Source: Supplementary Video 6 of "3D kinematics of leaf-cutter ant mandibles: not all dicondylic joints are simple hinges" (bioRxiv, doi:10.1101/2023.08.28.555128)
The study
The authors film the mandibles of live Atta vollenweideri workers and reconstruct their motion in 3D, to test whether the mandible joint behaves as a simple hinge, that is, whether each mandible rotates about one fixed axis. Yaw means rotation in the horizontal plane of the head; pitch means rotation in the sagittal plane.

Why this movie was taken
It is one of two example sequences (Videos 5 and 6) accompanying the 3D motion analysis. It appears to be a single greyscale view from the four-camera rig, which recorded at 60 frames per second. The worker (about 20 to 24 mg, no genetic modification) has its head clamped in a 3D printed mount. In these recordings, small white spots of correction fluid on a mandible serve as tracking markers; not every bright patch need be a marker. There are 16 frames; no clock or scale bar is visible, and the playback timing is not stated. Mandibles are about 1.8 mm long.

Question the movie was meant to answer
How do the two mandibles move relative to the head and to each other, and does the motion look like rotation about a single fixed axis?

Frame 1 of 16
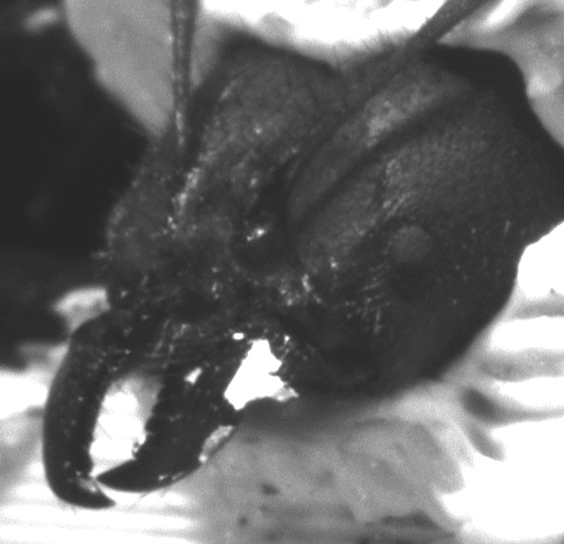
A leaf-cutter worker holds its two toothed mandibles nearly closed, each hinged at a front corner of the clamped head. With the head fixed, any mandible movement must come from its own joint and muscles. In ants generally, a large closer muscle fills much of the head capsule and pulls the inner side of the mandible base through a tendon-like apodeme, while a much smaller opener pulls on the other side of the joint. The broad, swollen head behind the eye fits a capsule packed with closer muscle, although no muscle is visible here. Many insect mandibles articulate at two condyles, which would confine them to one axis; whether the ant joint is that constrained is the question. A pure hinge would carry every point on a mandible along an arc about one fixed line, whereas changing combinations of yaw and pitch would reveal additional freedom.

At present the tips meet or overlap in this view, while the toothed inner margins still enclose a gap, so the blades are not fully shut. The small white patches on the nearer mandible are probably tracking markers. One still cannot show whether the muscles are active, and a single oblique view cannot separate yaw from pitch.

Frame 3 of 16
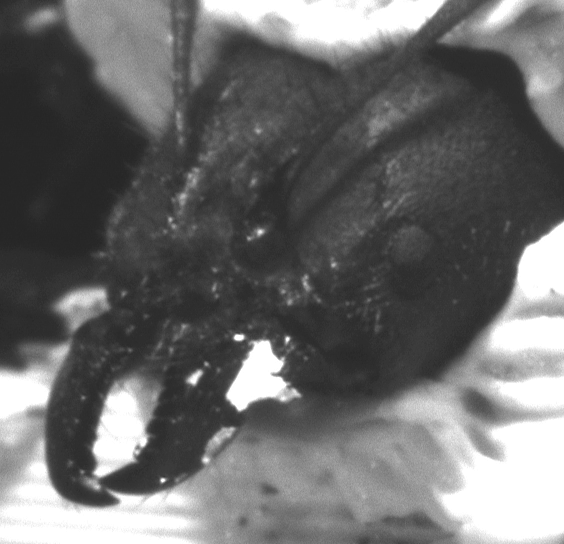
The two mandibles are making a small, joint swing in the same direction rather than opening or closing as mirror images. The far mandible edges inward, toward closing, while the near mandible gives way outward, toward opening, so the gap between their toothed margins barely changes. The eye and antennal bases stay put, which places the motion at the mandible joints rather than in the head. On the near mandible, the tip travels farther than the marker near its base, as expected for rotation about a joint.

The far closer muscle is probably pulling slightly harder, or the near one relaxing. Because the tips appear to overlap, the far blade could be pushing its partner passively; alternatively, the near opener could be active. This view cannot distinguish these, nor confirm contact in depth. The near tip also shifts slightly away from the head, but such a small excursion is compatible with either one fixed axis or combined yaw and pitch.

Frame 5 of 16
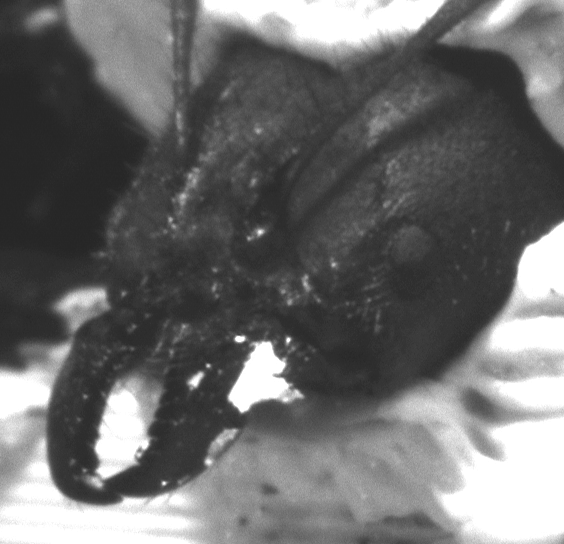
The two mandibles keep swinging together in the same direction, the far one closing and the near one yielding outward. A second component is now clearer: the near blade and its markers drift away from the head as they move outward, while the far tip lifts slightly toward it. The notch between the overlapping tips therefore narrows, while the toothed margins stay about as far apart. The eye and head surface hold still, and the shift builds gradually in one direction, so it is slow joint motion rather than a snap.

On the near mandible, even patches close to the base move partly along the blade. That is suggestive of pitch added to yaw, but rotation about a single axis tilted to this view could project the same way. Unequal closer tension, with one blade pushing on the other, remains a plausible cause. If the tips do touch, contact forces might also be deflecting the blades, so this small movement cannot settle whether the joint is a hinge.

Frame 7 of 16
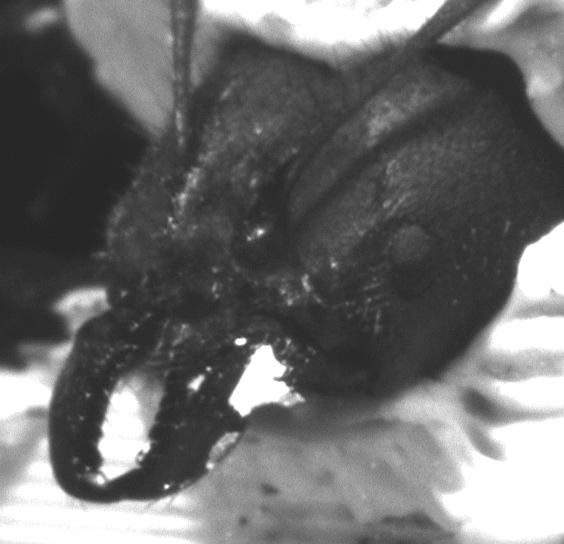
The near mandible changes course: its outward swing almost stalls and it moves mainly away from the head, while the far blade keeps closing along an unbroken path and its tip rises slightly. The notch between their lower outlines has disappeared as the tips slide past one another, yet the toothed gap keeps nearly the same width, so this is still not a bite.

On the near mandible, patches by the base move almost as far along the blade as those near the tip, and every patch turns at the same moment. A point on a fixed hinge follows one smooth arc, even when the hinge is seen obliquely, so a turn like this is hard to reconcile with a single axis. In the companion sequence (Video 5), where mandibles with the same markers close freely, the outer patches travel almost sideways as the tips approach. The new movement away from the head therefore departs from ordinary yaw and probably is pitch, although sliding of the mandible base would look similar in one view.

The turn comes as the tips overlap more deeply, so the far blade, driven by its closer, may be deflecting its partner. Overlapping silhouettes do not prove contact.

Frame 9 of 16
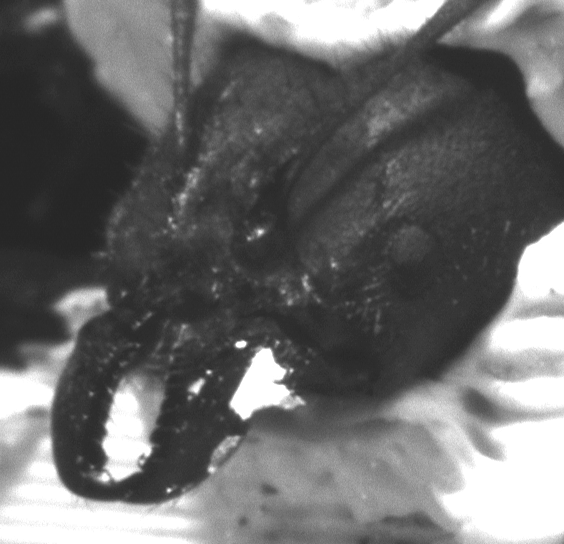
The mandibles continue their coupled drift at a similar, gradual pace. The far blade closes further, while the near blade opens slightly and keeps moving away from the clamped head. The near blade, rather than the far tip, now forms the lowest part of their joint outline. The toothed gap shifts with them and narrows little, if at all, so there is still no bite.

Marks along the near blade separate two components: sideways motion is almost absent in the small patch by the base but evident near the tip, whereas both move away from the head, the base patch somewhat less. The sideways gradient fits yaw about the joint. The shared shift along the blade continues the departure from the nearly sideways path that the outer patches follow during free closing in Video 5, and so favours pitch, or sliding at the joint, added to that yaw.

Sustained closer pull on the far side, with that blade pressing its partner aside, remains a likely cause. Active movement on the near side would look similar, and contact is still unproven.

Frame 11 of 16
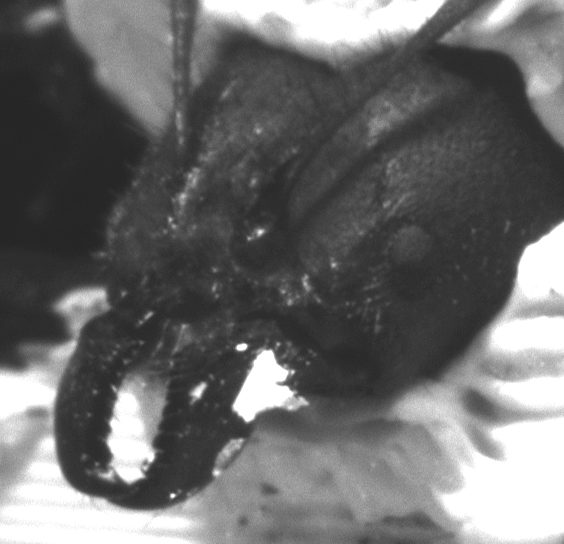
The mandibles continue the same coupled swing, which has now carried the near blade clearly past its partner. The far blade still closes inward, its tip rising slightly toward the head, while the near blade yields outward and away from the head. A fresh step in their lower outline marks where the near blade projects beyond the far one, reversing the earlier overlap. The toothed gap travels with both blades and narrows only slightly, so this remains sliding rather than biting.

On the near mandible, the shift away from the head is roughly twice as large near the tip as in the small base patch. That gradient favours rotation at the joint over the whole blade sliding outward, and over this interval alone turning in one plane about the outer corner of the head would fit. The two sides are not mirror images, however. The far blade rises along a smooth continuation of its closing path, so it needs no pitch. The near blade has left the path followed during free closing in Video 5, so added pitch on that side remains likely. Unequal closer pull with the tips pressing and slipping remains the likely driver; contact is unproven.

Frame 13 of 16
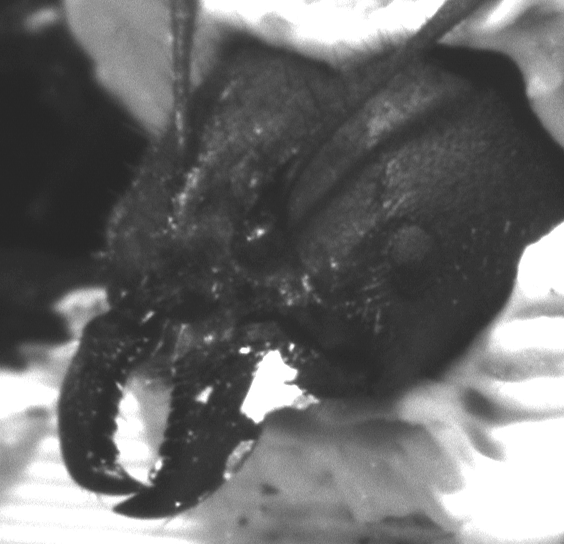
The near mandible's outward swing suddenly speeds up, its outer-edge patches covering more than twice the sideways distance of the preceding interval, while the far blade closes only slightly faster. The tips now visibly separate: light shows between the far tip and the near tip, which projects beyond it. Any remaining contact would therefore be farther back, where the far tip meets or overlaps the near blade's inner margin. The far blade may be pressing there, perhaps with better leverage now that the tips have cleared one another, with active opening still possible. The gap between the teeth hardly changes, so this is still not a bite.

On the near blade, the outer-edge patches move mainly sideways while the tip moves mainly away from the head, as expected for yaw about a joint near the outer corner of the head, because the tip curves inward of that joint. The swing is yaw again, but from a displaced position. Compared with free closing in Video 5 at almost the same yaw, the near blade's outer patches lie farther from the head by about 3% of the blade's visible length. Two positions at one yaw angle imply a second movement, most simply pitch, although sliding at the joint could look similar.

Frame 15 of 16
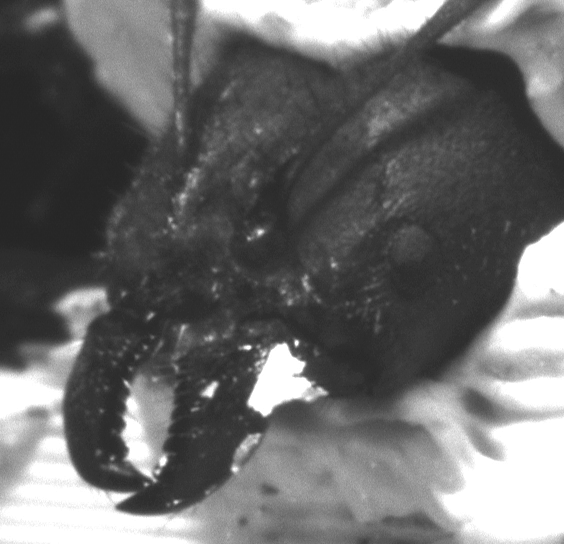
The near mandible abruptly shifts toward the head while still yielding outward, reversing the component along the blade that earlier carried it away from the head. Its marker patches jump headward together in the first half of the interval, the outer ones by about 3% of the blade's visible length, then move almost purely sideways, while the head stays still. The far blade makes its largest closing step so far during the same jump, its tip rising a little, and the toothed gap narrows by roughly a tenth.

A point turning about one fixed axis should keep following the same smooth arc, not turn sharply while its outward motion continues. The jump brings the near blade's markers close to the path they follow during free closing in Video 5, and glints and the thinned base patch come to resemble that sequence too. The earlier displacement was therefore a temporary deflection away from the usual yaw path, now largely released. Pitch is the likeliest form of it, although the mandible base could instead have slid in its joint, which one view cannot exclude.

The far tip slipping along its partner and releasing load would explain why both blades jump together. A change in muscle pull remains possible.

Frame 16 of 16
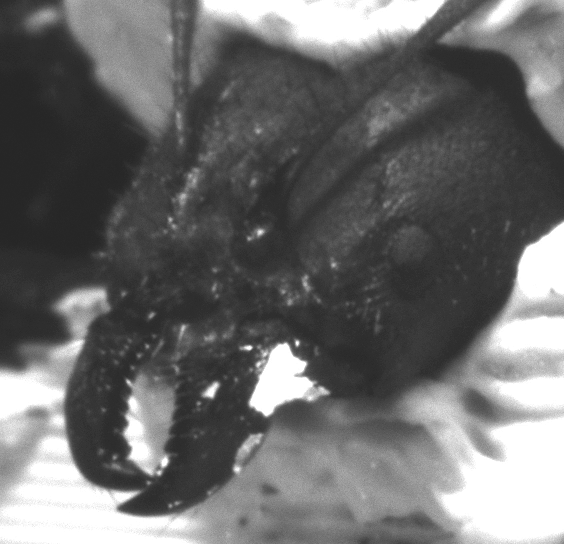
The mandibles return to their slow, shared swing after the near blade's abrupt headward shift. The far blade closes by another small step, the near blade yields outward with it, and the toothed gap narrows very slightly while the head stays still. On the near mandible, the tip and outer-edge patch move slightly farther sideways than the small patch nearer the base, as expected for mainly yaw about the joint.

The headward shift neither continues nor reverses. The near mandible now yaws close to the path its markers trace when the mandibles close freely in Video 5, so it seems to have returned to its usual track rather than settled at a new offset. The same joint has thus carried the blade both on that track and displaced from it, which is hard to reconcile with one fixed axis and favours separately variable pitch, although sliding of the base within its joint could look similar. Unequal closer pull transmitted through blade contact remains a plausible driver. The sequence ends without a bite, and only the 3D reconstruction can confirm the second rotation.

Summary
A leaf-cutter worker with a clamped head swings both mandibles in the same direction instead of opening and closing them as mirror images. The far blade closes while the near blade yields outward; the still eye and head surface place the motion at the mandible joints. In ants generally, a large closer and a small opener drive each mandible (in Atta the opener has about 5% of the closer's volume [PMC9929505]); no muscle is visible here. Unequal closer pull, passed on by one blade pressing its partner, probably explains the coupling.

No clock is visible, so times are frame numbers. In frame 1 the far tip lies beyond the near one, the toothed margins enclosing a gap. The near blade first yields outward, then from about frame 5 turns to move mainly away from the head as the tips overlap and their order reverses. Between frames 11 and 13 its outward swing surges and the tips visibly separate. Between frames 13 and 14 it abruptly shifts headward while still moving outward, as the far blade makes its largest closing step. Slow swinging then resumes to frame 16. The toothed gap narrows only modestly overall, with no bite.

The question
Partly answered. Relative to the head, the far mandible closes along a smooth path and the near one opens; relative to each other, they swing together while their tips slide past (frames 1, 5, 9, 13). The far blade's motion gives no clear sign of more than one axis.

The near blade does not look like a simple hinge. Its markers change course near frame 5 and jump headward between frames 13 and 14, whereas a fixed axis would carry each along one smooth arc. Video 5, where mandibles with the same markers close freely in the same view, shows the usual yaw path. At frame 13 the near blade's outer patches lie farther from the head than that path by about 3% of the blade's visible length; after the jump they lie close to it. Added pitch during blade overlap fits best, but sliding at the joint or another rotation could look similar. The small excursion and single view leave confirmation to the 3D reconstruction.

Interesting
1. The two mandibles stay coupled for the whole sequence. One may backdrive the other through contact, meaning the joint yields to external load in yaw and probably in pitch. Joint motion is clear; contact and passive yielding are moderately likely. Recording from both closers and openers, or pushing one blade with a force probe, would test this.

2. The near blade's sudden headward shift looks like a slip that releases a deflection, because it returns the blade toward its free-closing path and coincides with the far blade's largest step. A change in muscle pull is not excluded. Faster filming with contact-force sensing would show whether slipping comes first, and repeating it with the far blade held away would test whether contact is needed.

3. During that shift, the near blade's outer patches move farther than its tip, a small base patch becomes thinner and new glints appear. The blade may also be rolling about its long axis. Confidence is low, since a small change of tilt alone could alter glints and partial covering could thin the patch. Three or more non-collinear markers tracked in 3D would separate roll, pitch and translation.

